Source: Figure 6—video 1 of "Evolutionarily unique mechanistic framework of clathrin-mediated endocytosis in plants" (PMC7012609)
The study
The authors use electron microscopy and live imaging in Arabidopsis to characterise how clathrin-coated vesicles (CCVs) form at the plasma membrane and what happens to them afterwards inside the cell.

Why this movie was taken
It belongs to the part on the vesicle coat after scission, following two coat components at once. It shows living hypocotyl epidermal cells expressing TPLATE-GFP (a proposed endocytic adaptor) and CLC2-RFP (clathrin light chain 2), with no drug treatment mentioned, imaged by dual-channel TIRF, which lights only a shallow layer at the cell surface. Three panels show the same field: CLC2 (left, displayed green), TPLATE (middle, displayed magenta) and composite (right). Display colours are not the tag colours. CLC2 marks both small endocytic foci and larger structures, the early endosome/trans-Golgi network (EE/TGN). Arrows mark CCVs to follow. The clock is in seconds (0.0 to 24.5 in the frames shown); the related figure panel uses 0.5 s intervals. Scale bar 1 µm.

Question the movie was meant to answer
How do the CLC2 and TPLATE signals of the arrowed vesicles behave over time, and where do those vesicles go relative to the larger CLC2-marked structures?

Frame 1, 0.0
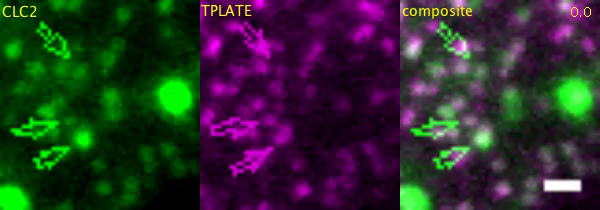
In these hypocotyl epidermal cells, the cortex is taking up plasma membrane at many sites at once. At each site, adaptors gather cargo while clathrin triskelia, each carrying light chains such as CLC2, assemble a cage around the budding membrane. TPLATE was proposed as one of these adaptors, but later work places it mainly at the rim of the pit, where it helps bend the membrane (PMC8691179). After scission the vesicle heads inward, eventually delivering cargo to the EE/TGN, which carries clathrin of its own. In animal cells and yeast, the coat is largely shed within seconds of scission. The movie asks whether plant vesicles do the same, or keep CLC2 and TPLATE as they travel, and whether the two leave together.

At time zero, many diffraction-limited foci carry both proteins in varying proportions, as expected if they are at different stages of coat assembly, though a single frame cannot show which are still attached to the membrane. Two much larger bodies, the fuller one nearly 1 µm across, are intensely CLC2-rich with little or no TPLATE, which fits EE/TGN lying close enough to the surface for TIRF to reach. A compact, CLC2-bright spot beside the two lower arrows also holds TPLATE, so it is more likely a coated vesicle or pit than a small TGN. The upper arrow likewise points to a double-labelled focus. No arrowed focus has yet reached a large body.

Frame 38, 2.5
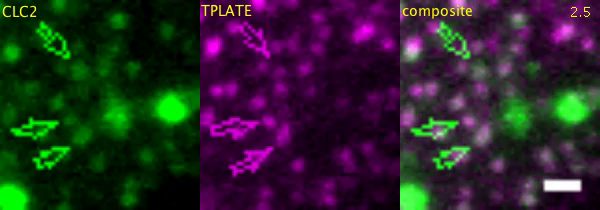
The endomembrane system under the cortex is on the move, while many TPLATE foci stay put, as expected for sites anchored at the plasma membrane. The CLC2-bright spot beside the lower arrows dims sharply by 0.5 s, when a similar bright spot appears about 0.8 µm away at the lower arrow. If they are the same body, it travelled at over 1 µm/s, probably by actomyosin-driven streaming. The focus carrying TPLATE with weaker CLC2 remains behind, so my earlier reading needs correcting: a mobile clathrin-rich body may simply have overlain a separate endocytic site, the one the lower arrow marks.

The arrowed foci themselves hold still. The upper one, just beyond its arrow's tip, and the one at the middle arrow keep CLC2 and TPLATE at nearly the same spot through 2.5 s, so neither vesicle nor pit has yet left or shed its coat. Elsewhere, a streak carrying both proteins lasts about 2 s, perhaps coated vesicles in motion or a row of foci.

The EE/TGN drifts about 0.3 µm, and a diffuse, TPLATE-poor CLC2 body beside it compacts then spreads, probably another TGN element changing shape or depth. No vesicle can be traced into either.

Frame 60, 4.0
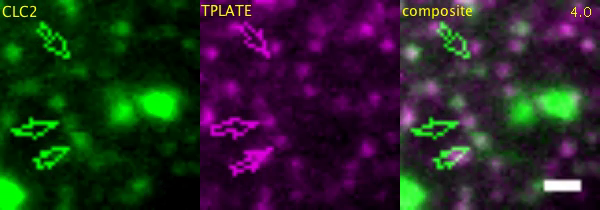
The CLC2-rich endosomal compartments are moving closer together beneath a cortex where endocytosis continues. The EE/TGN barely moves until 3.0 s, then shifts about 0.35 µm over the next second and lengthens toward its smaller neighbour. The gap between their centres shrinks from about 1.5 to 1 µm. This uneven motion probably reflects actin-myosin transport or streaming, though a change in depth could also alter their outlines. The neighbour again compacts, spreads and brightens, and the two still have distinct peaks, so fusion is not shown. Both remain almost free of TPLATE, so their clathrin is probably mostly the organelles' own pool.

At about 3.5 s a short-lived CLC2 trail reaches toward the neighbour, but TPLATE foci lie along it. It could be vesicles in transit or a row of fixed sites, so delivery is unproven.

All three arrowed foci stay nearly fixed and carry both proteins, like membrane-tethered pits. A TPLATE focus with little CLC2, present beside the upper arrow since the start, also persists, perhaps an early or clathrin-poor site. About 1.5 µm from that arrow, a new focus becomes distinct in both proteins by 3.0 s and holds its place, through rapid recruitment or a coated structure entering the TIRF layer.

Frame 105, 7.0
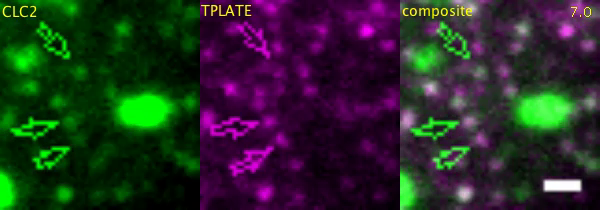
The two CLC2-rich EE/TGN bodies converge into what now looks like a single compartment. They are separate at 5.0 s and bridged at 5.5 s. By 6.0 s they form one elongated mass, which rounds into an ellipse about 1.4 µm long by 7.0 s. Joining and then relaxing in shape fits fusion of TGN elements, but close docking or overlap in depth is equally possible, since display saturation would hide separate peaks. TPLATE does not build up with them, so this clathrin still appears largely separate from the endocytic coat.

The three arrowed foci keep both CLC2 and TPLATE and hardly move. Their CLC2 dips and recovers from one half-second to the next, as at the lowest one around 5.0 s, so a single dim frame does not mean coat loss. A separate TPLATE-rich focus lying under the shaft of the lowest arrow persists to 6.0 s and has faded by 7.0 s, through scission, coat loss or movement out of the TIRF layer. Below it, another focus is now bright in both proteins.

Near the upper arrow, a broad, TPLATE-poor CLC2 body appears, probably a small TGN element entering the TIRF layer. No vesicle delivery is traceable.

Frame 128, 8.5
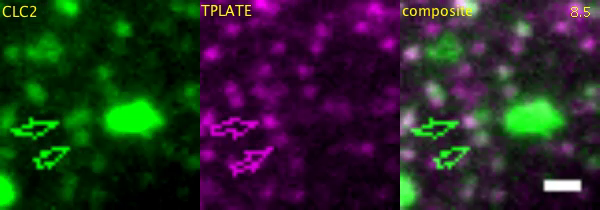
The vesicle or pit at the upper arrow loses its whole coat signal at once. Its CLC2 and TPLATE are both clear and aligned at 7.5 s and both at or near background by 8.0 s, while a TPLATE focus about 0.7 µm away is unchanged. Departure from the TIRF layer with both proteins aboard fits, but joint uncoating within half a second would look the same. It is still over a micron from any EE/TGN body.

The EE/TGN mass stays together as it is reshaped and carried along, so the two bodies that met now behave as a linked unit, though docking is still not excluded. It draws into a blunt wedge by 7.5 s, stretches into a lobed form about 1.5 µm long, and ends about 0.4 µm nearer the lower arrows. At 8.5 s CLC2 at the middle arrow is drawn out toward it while TPLATE stays compact and fixed. The other TPLATE-poor CLC2 body shifts about 0.6 µm while spreading and dimming, fitting a TGN element moving or sinking.

The double-labelled focus below the lowest arrow loses most of its CLC2 by 7.5 s, while TPLATE dims but persists, so the signals need not fall together. Between the EE/TGN and the upper arrow, a TPLATE focus gains CLC2 by 8.5 s, through recruitment or a faint strand passing beneath.

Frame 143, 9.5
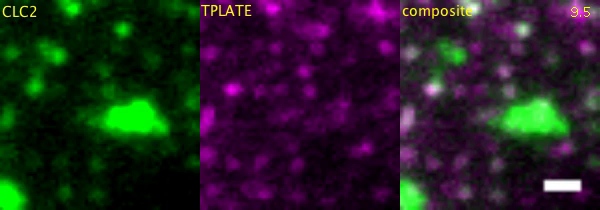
The two lower arrowed endocytic structures lose CLC2 and TPLATE within the same half-second, as the EE/TGN margin reaches toward them. At 9.0 s the lowest focus still carries both labels, having moved about 0.15 µm toward the organelle. At the middle focus, the CLC2 peak now lies about 0.2 µm toward the organelle while strong TPLATE stays put. A coated vesicle may be drawing away from TPLATE left at the membrane, as rim localisation of TPLATE would allow (PMC8691179), or a separate CLC2 spot may be passing. Neither focus remains at 9.5 s. Joint loss fits vesicles leaving the TIRF layer, but rapid uncoating would look the same at this interval.

At 9.5 s a faint CLC2 haze spans the gap between the middle focus's former site and the EE/TGN, with a weak TPLATE patch nearby. This could be a fast vesicle smeared on its way in, or a TGN edge sweeping over the site, so pick-up by the organelle is possible but unproven.

The EE/TGN flattens into a broad wedge and still holds little TPLATE. Further away, a double-labelled focus becomes compact and brighter in TPLATE by 9.0 s and persists, showing that the arrowed losses were not a general fading. The smaller TPLATE-poor body condenses again, as a mobile TGN element might.

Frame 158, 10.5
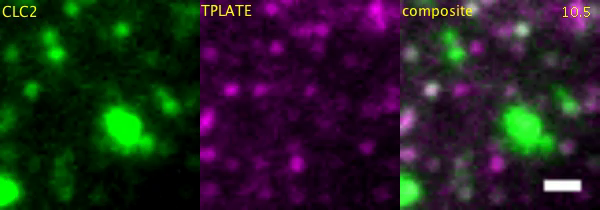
The EE/TGN mass contracts, probably as the tension or streaming that had drawn it out relaxes. Its body shortens from a wedge about 1.8 µm long to a compact ellipse about 1.2 µm long by 10.0 s, then tilts. A small CLC2-rich knob stays attached at one side, perhaps a TGN tubule or bud, or a trapped remnant of the wedge.

Beside it, a faint beaded CLC2 strand appears at 10.0 s. By 10.5 s an elongated spot lies about 1.4 µm from the compartment's centre. It could be a fragment shed by the EE/TGN or a separate element passing, so the direction of traffic is unresolved. It carries little TPLATE. The faint CLC2 above the EE/TGN mostly fades by 10.5 s, without a traceable delivery.

Just below the EE/TGN, a fixed TPLATE focus brightens by 10.5 s with almost no CLC2, through adaptor recruitment or a change in depth. Elsewhere, a TPLATE-poor CLC2 body resolves into two lobes about 0.5 µm apart, probably TGN elements shifting.

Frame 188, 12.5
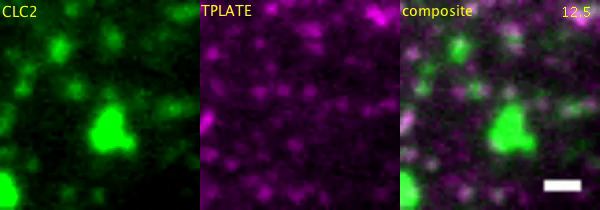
A clathrin-coated vesicle probably leaves the membrane and sheds TPLATE before clathrin. At the double-labelled focus that had outlasted the lower arrowed pair, the CLC2 spot lies about 0.2 µm or more aside by 11.0 s while TPLATE is still at the site. TPLATE fades by 11.5 s, yet the CLC2 spot stays bright and creeps further away through 12.5 s. The same order is common in departing vesicles in other recordings (PMC8691179); a passing CLC2 body is a less likely alternative here.

The EE/TGN is again being stretched and carried along, and it meets a smaller CLC2-positive structure. By 11.0 s it narrows to about 1.5 µm long, and a small satellite appears some 0.8 µm from its centre. The satellite stays nearly in place until 12.0 s, while the compartment shifts and broadens over it, forming one lobe by 12.5 s, by fusion, docking or overlap.

Nearly 3 µm from the EE/TGN, the double-labelled focus that had been fixed since 3.0 s leaves its site by 12.5 s, its CLC2 displaced about 0.35 µm toward the organelle.

At 11.0 s a curved streak of TPLATE with faint CLC2 runs beside the EE/TGN, then weakens. Patchy TPLATE returns there by 12.0 s, so a row of sites explains it better than one fast vesicle.

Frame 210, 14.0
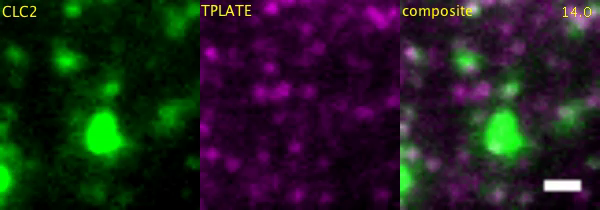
A probable clathrin-coated vesicle moves stepwise toward the EE/TGN after leaving a site it had held for about 9 s. Its CLC2 spot, displaced at 12.5 s, lies another 0.6 µm closer at 13.0 s, at a place that held no TPLATE before and now does, so both coat proteins seem to have travelled nearly 1 µm from the original site within a second. It pauses until 13.5 s. At 14.0 s a CLC2 spot of similar brightness lies another 0.8 µm closer, still roughly 0.6 µm from the compartment's edge. Such stop-and-go motion suits actomyosin transport or streaming. The last position coincides with a TPLATE focus present since before the move, which does not brighten as the spot arrives. So the vesicle may have shed TPLATE while keeping clathrin, or the last CLC2 spot may be clathrin recruited at that fixed site. Contact is not seen.

The other CLC2 spot, which had lost TPLATE, drifts on, weakens at 13.5 s and is gone by 14.0 s. That fits uncoating or sinking about 2.5 s after its TPLATE faded.

At two fixed TPLATE foci nearby, the CLC2 spot between them is gone by 13.0 s while TPLATE persists and brightens, again separating mobile clathrin from anchored adaptor.

The EE/TGN narrows, exposing its side lobe at 13.0 s, then largely reabsorbs or covers it by 14.0 s. That stable association suggests linkage more than a chance crossing.

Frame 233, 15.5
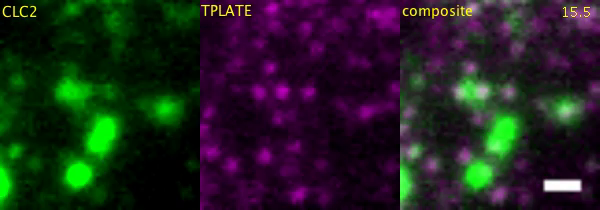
The EE/TGN appears to divide, or to release one of the elements it had gathered. It rounds up at 14.5 s, is drawn out to about 1.4 µm with a faint CLC2 tail at 15.0 s, and by 15.5 s is a slimmer body plus a rounded one, centres about 1.3 µm apart. Their combined area roughly matches the earlier mass, which favours separation over a new TGN element rising into the TIRF layer, though that remains possible. So the earlier joining may have been reversible docking rather than stable fusion. Both bodies remain TPLATE-poor.

The suspected inbound CLC2 spot loses about half its brightness by 14.5 s, without reaching the EE/TGN. It may have uncoated, sunk or been passed on. The TPLATE focus at that spot stays fixed, but it was there before the CLC2 arrived, so its persistence neither supports nor refutes stepwise transport. No delivery is seen.

A TPLATE-poor CLC2 body, probably a small TGN element, travels about 0.9 µm and spreads over two stationary TPLATE foci, showing how overlap can mimic a double-labelled vesicle.

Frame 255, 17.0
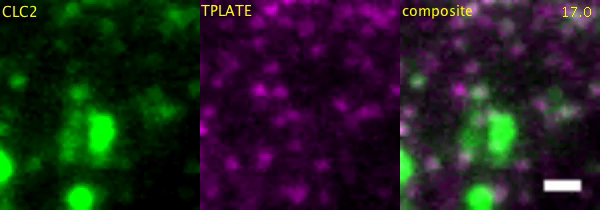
The EE/TGN elements complete the separation suspected at 15.5 s, passing through a thin connection. The upper body gathers into a compact head with a dimmer lobe at 16.0 s, and by 16.5 s a faint CLC2 tail reaches the lower, rounded body. By 17.0 s the bridge is gone and the centres lie about 1.8 µm apart, the lower body having moved off with increasing speed. A stretched, then broken TGN tubule is plausible, but two bodies briefly overlapping is not excluded.

The mobile TPLATE-poor body drifts from the fixed TPLATE foci toward the upper EE/TGN, where a CLC2 sheet appears at 16.5 s and becomes a haze by 17.0 s. This may be TGN membrane joining or passing by, rather than an endocytic vesicle.

Its departure unmasks the endocytic sites: one TPLATE focus keeps a compact CLC2 spot, probably its own clathrin, while its neighbour has little. A third loses TPLATE by 16.5 s, through departure or disassembly.

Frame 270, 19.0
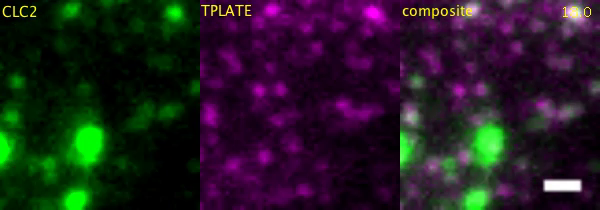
The EE/TGN appears to gather in loose membrane beside it and then round up. By 17.5 s the diffuse CLC2 sheet condenses into an arm joined to the compartment's side, while the main body stretches downward. By 18.0 s the arm is gone, and the body is a compact ellipse roughly 1 µm long, nearly 0.5 µm from its 17.0 s position. Incorporation of a TGN element and relaxation would fit. However, small TPLATE-poor CLC2 spots now lie about 1.3 µm away, so part of the arm may instead have detached or sunk.

At 17.5 s the arm's end overlay a fixed TPLATE focus, making it look double-labelled; TPLATE remains after the arm has gone. The TPLATE focus I thought kept its own clathrin also loses most CLC2 by 17.5 s, so that clathrin may have been passing.

Far from the EE/TGN, a focus is bright in both proteins at 18.0 s, consistent with a coated pit or vesicle. No delivery is traceable.

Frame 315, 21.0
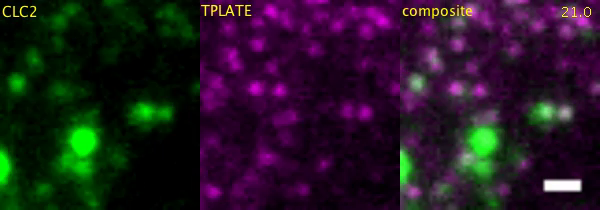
The EE/TGN extends and partly separates a lobe, then draws it close again. Part of the rounded body first protrudes as a dimmer CLC2 lobe, and by 19.5 s this is a spot about 1 µm away on a faint bridge. It abuts the compartment again at 20.0 s, then spreads into an uneven fringe by 21.0 s while the core stays compact. A TGN tubule stretching and recoiling fits, but an adjoining element changing depth is possible. TPLATE beneath one side of the fringe was already there, so that overlap does not show delivery. The other, departing TGN body leaves the imaged area.

Well away, CLC2 brightens over a row of TPLATE foci, which resolves into two double-labelled spots by 21.0 s. Its excess CLC2 extends beyond TPLATE, so a small TGN element may be arriving beneath sites that also recruit clathrin.

At the distant double-labelled focus, the CLC2 spot moves off about 0.3 µm by 18.5 s and 0.6 µm by 19.0 s, while TPLATE stays at the site. A passing CLC2 body would look like this, but so would a coated vesicle leaving TPLATE behind at the membrane. Either way, the two proteins did not depart together.

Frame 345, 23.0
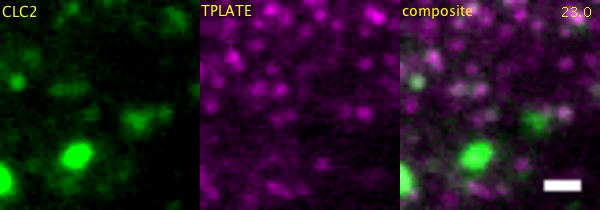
The EE/TGN draws its loose membrane back in while continuing to move. Its CLC2 fringe shrinks by 21.5 s and the body is compact by 22.0 s. A short tail re-forms at 22.5 s and disappears by 23.0 s, fitting repeated stretching and recoil of TGN membrane. The compartment shifts about 0.4 µm, mostly before 22.0 s. A second large CLC2 body, partly in view at the edge of the imaged area since the start, moves mostly afterward, so simple shared drift is unlikely.

A fixed TPLATE focus is overlapped by the EE/TGN, becomes a faint streak at 22.5 s and is gone by 23.0 s. It could be a coated vesicle leaving or transferring, or adaptor disassembly; the compartment's intense CLC2 hides the vesicle's own clathrin.

At the distant TPLATE pair, excess CLC2 spreads and slips about 0.3 µm aside, supporting a passing TGN element. Faint CLC2 newly bridges another TPLATE pair at 23.0 s, through recruitment or a passing tubule.

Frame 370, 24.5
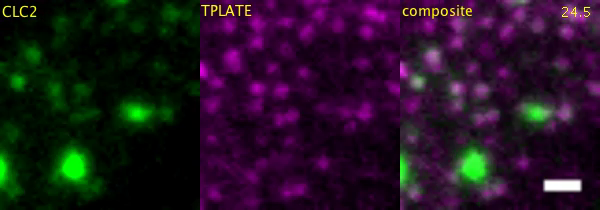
The EE/TGN continues to travel and change shape while the endocytic sites above it stay in place. Its body swings from a tilted ellipse to a rounder teardrop and moves about 0.3 µm, trailing a faint CLC2 skirt toward a TPLATE pair. The organelle approaches those sites, so their closeness is not vesicle delivery. The second large CLC2 body moves the opposite way and partly leaves view, further arguing against shared drift.

The smaller TPLATE-poor body condenses at 23.5 s with a faint beaded strand running past the neighbouring TPLATE focus, spreads at 24.0 s, then is compact and brighter at 24.5 s. A small TGN element changing shape or depth would fit.

The CLC2 bridge over the other TPLATE pair breaks up by 23.5 s. By 24.5 s separate CLC2 patches lie near each fixed focus, suggesting locally recruited clathrin beneath a passing strand, though one patch extends beyond its TPLATE.

No transfer is traceable to the end. The arrowed foci's losses by 8.0 and 9.5 s remain ambiguous between departure and uncoating; the clearest moving coats were the two unarrowed ones that left their sites between 11.0 and 13.0 s.

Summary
At the plasma membrane, adaptors and clathrin gather cargo and shape buds. After scission, vesicles carry cargo inward to the EE/TGN, which has clathrin of its own. Here, many TPLATE foci stay fixed for seconds, as membrane-anchored sites would, with variable CLC2. Beneath them, CLC2-rich, TPLATE-poor EE/TGN bodies move and change shape continually, probably through actomyosin pulling or streaming. Two converge between 3.0 and 6.0 s into one mass. It stretches at 8.0 s, meets a small CLC2 satellite by 12.5 s, and separates through a thin bridge between 15.5 and 17.0 s. The remaining body later extends and draws back side lobes (19.0–23.0 s).

The focus at the upper arrow keeps both labels until 7.5 s and loses both by 8.0 s. The two double-labelled foci by the lower arrows, about 1 µm or less from the EE/TGN's edge at 8.5 s, vanish together between 9.0 and 9.5 s as that edge advances. Two unarrowed foci then leave their sites: one CLC2 spot moves aside and outlasts its TPLATE by about 2 s (11.0–13.5 s), and one carrying both labels travels nearly 1 µm toward the EE/TGN (12.0–13.0 s). Small CLC2 bodies also pass beneath fixed TPLATE foci, temporarily making them look double-labelled.

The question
Partly. The three arrowed foci hold still and carry both CLC2 and TPLATE until they disappear, and at each one both signals go within one 0.5 s interval. This fits vesicles leaving the TIRF layer with coat still aboard; rapid joint uncoating would look the same, and scission itself is not marked. Simultaneity is least certain at the middle focus, where CLC2 at 9.0 s lies about 0.2 µm toward the EE/TGN while TPLATE stays put. The unarrowed CLC2 spot that outlasts its TPLATE suggests TPLATE can go first. In other recordings most departing vesicles lost TPLATE before CLC2, and about 28% lost both together (PMC8691179).

Destination is not clearly shown. The lowest focus shifts slightly toward the EE/TGN before vanishing, and a faint CLC2 haze with weak TPLATE nearby spans part of the gap at 9.5 s, but I could not trace contact or transfer. The upper focus disappears over a micron from any EE/TGN body. The EE/TGN also moves toward fixed sites, so proximity alone is weak evidence.

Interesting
1. EE/TGN bodies join, then separate through a thin link (3.0–17.0 s). This could mean reversible docking or tubule-linked exchange rather than stable fusion. Joining and parting are clear in projection; the mechanism is uncertain. Photoconverting one body would test content mixing, and actin or myosin inhibition would test the driving force.

2. The two labels part in both directions. TPLATE often stays at a site after CLC2 leaves (for example 7.5, 13.0 and after 18.0 s), while one moving CLC2 spot outlasts TPLATE (11.5–13.5 s). TPLATE at the rim of the pit (PMC8691179) could be left at the membrane or lost early from a departing vesicle, or TGN elements may pass beneath fixed sites. I favour passage in several cases, with moderate confidence. A TGN marker as a third label, with faster imaging at varied TIRF depth, could separate these.

3. EE/TGN clathrin carries little TPLATE throughout. If coated vesicles arrive with TPLATE, it may be shed quickly or diluted; alternatively, most of this clathrin is recruited by other adaptors, such as AP-1, which shares a TGN zone with clathrin in Arabidopsis (PMC7997971). The contrast is clear, but its cause is a guess. Photoactivating TPLATE at the membrane and co-imaging AP-1 would test it.

